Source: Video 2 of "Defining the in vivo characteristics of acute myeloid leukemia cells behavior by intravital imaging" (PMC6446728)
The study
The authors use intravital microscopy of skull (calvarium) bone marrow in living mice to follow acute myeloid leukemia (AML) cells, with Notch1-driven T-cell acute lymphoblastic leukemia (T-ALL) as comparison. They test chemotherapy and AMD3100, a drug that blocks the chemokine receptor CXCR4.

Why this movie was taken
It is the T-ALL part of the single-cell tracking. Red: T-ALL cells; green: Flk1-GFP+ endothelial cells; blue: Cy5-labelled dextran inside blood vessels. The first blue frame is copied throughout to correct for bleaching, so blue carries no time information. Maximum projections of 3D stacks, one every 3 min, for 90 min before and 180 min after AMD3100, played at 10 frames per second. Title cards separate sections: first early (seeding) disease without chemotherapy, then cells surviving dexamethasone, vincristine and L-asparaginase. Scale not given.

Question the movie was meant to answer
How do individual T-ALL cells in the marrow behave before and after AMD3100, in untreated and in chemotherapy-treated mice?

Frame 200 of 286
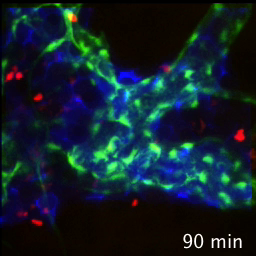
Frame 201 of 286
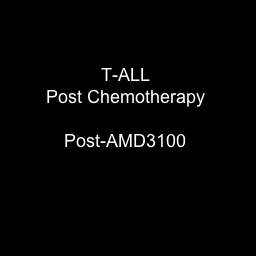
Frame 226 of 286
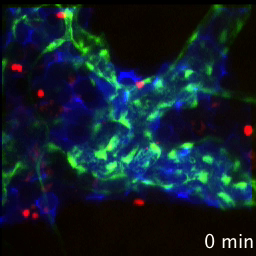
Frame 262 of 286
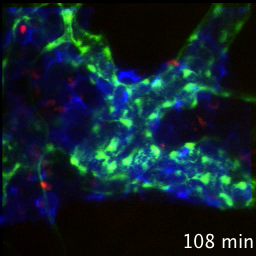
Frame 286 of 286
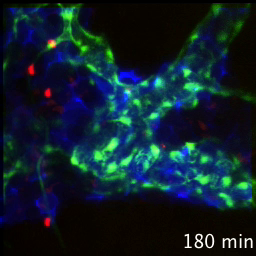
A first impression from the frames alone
A survivor waits at the vessel edge, lies across the endothelium over dextran for two frames and vanishes. Seen: the cell sits outside the vessel edge (frame 237), overlaps the endothelial band and dextran at 57-60 min (frames 245-246), and is gone at 63 min. Known: a cell released into flow would leave within one 3-min interval. Inference: this may be entry into blood during CXCR4 blockade, a step rarely caught live. The projection and copied dextran image cannot prove that it was in the lumen.

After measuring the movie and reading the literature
Leukemia cell hops onto vessel, then disappears
After a drug that releases cells from bone marrow, one surviving leukemia cell sat beside a vessel for nearly an hour, lay over its edge for two frames and vanished, which may be entry into the blood (an effect the source paper already reports) but cannot be told from a loss of depth or focus.

First, what could not be tested. Whether this cell was inside the vessel needs its depth; the movie is a maximum projection with a copied dextran image. And a check made late came out against the claim: the cell vanishes at a frame where the whole image changes slightly.

What is seen is one event in one cell. In chemotherapy-treated marrow after AMD3100, a red T-ALL cell rests outside the lower endothelial line of a large vessel until 54 min. At 57 min it has moved about 12 pixels inward, onto dextran nearly three times brighter, its lower edge touching the endothelium. It remains at 60 min and is absent at 63 min. Red signal in a fixed window falls from 8,624 to 224 in that step.

A cell was already at this margin before the drug, so waiting is not a drug response. There it also dimmed for two frames and recovered, showing that depth can hide a cell here.

Entry into blood leads at 48%. The hop is inward, the cell stays compact, and no neighbour remains within reach. Over dextran, abrupt loss followed 2 of 11 bright cell-frames after the drug and 0 of 20 before; elsewhere, 1 of 85 after and 4 of 121 before. But both over-dextran losses involve frames, 247 and 254, where mean green makes two of its three largest steps; around our cell, 247 shows the second largest local change of 60 steps. Three other cells dim or are lost at 247, although a fourth stays bright. In supplementary video 4, 0 of 230 post-drug cell-frames over dextran were followed by abrupt loss, and pre-drug cells lie over dextran and crawl on. Loss in depth, or a move out of reach, is therefore nearly as likely, 45%; a faint one-frame blob 44 pixels away cannot be assigned. Death fits poorly against the authors' criterion of gradual shrinkage and fading. Cause by CXCR4 blockade is untested. Original z-stacks would decide.

The biology is already in the paper. Its text and Figure 2e report T-ALL mobilization after AMD3100 in seeding and chemoresistant disease. Video 4's legend puts mobilized cells inside vessels, and video 6's says its arrows mark intravasating cells. The nearest other opened paper, PMC5766835, images intravasation of healthy blood cells in leukemic marrow with the same labels. What remains is one unannotated candidate, not a finding.

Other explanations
1. Cell left the imaged depth (own movement or small focus change), or moved over 25 px between frames: about 45%. For: green-image step at 247 with 3 other cells dimming or lost then; margin cell dimmed and recovered at 198-199; 4 pre-drug losses off dextran. A faint blob at (98,185) in frame 247 only, 44 px away (peak 58 against 218), may be this cell or another. Against: endothelial features at the site stay sharp, the cell at (23,228) stays bright, no partial signal remains and no return nearby at 248. 2. Death: about 4%. The authors describe shrinkage and loss of red over time; here size is stable and loss abrupt. 3. Two different cells, one leaving and one lodging briefly: about 3%; needs a coincidence at 57 min. 4. Bad or spliced frame: below 1%.

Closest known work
PMC6446728 (source, opened and read): same model, drug and phenomenon, with T-ALL intravasation arrowed in another movie; only this unmarked cell is different. PMC5766835 (opened, passages read): intravital intravasation of healthy hematopoietic cells in AML marrow with Flk1-GFP and Cy5-dextran (Fig 5J, Movie S6); different cells, and no AMD3100 passage found with my search terms. Hawkins et al. Nature 2016 could not be opened under the id tried. PMC4452517 (monocyte egress, CXCR4) seen in search only. What is left as new: nothing established, one unannotated candidate example.

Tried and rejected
Lateral drift and frame splice: rejected. Depth or focus change at 247: tested by green-image steps and other cells and NOT rejected; it lowered my probability from 60% to 48%. Nearest-neighbour track endings: unreliable for fast cells, replaced by the no-cell-within-25-px test, which recovers the visible event; its counts shift slightly with edge limits. Magenta colour as proof of lumen: rejected by pre-drug cells. Gradual death: no shrinkage. Link to the cell drifting in frames 250-253: enters about 94 px away near the right edge, unsupported.

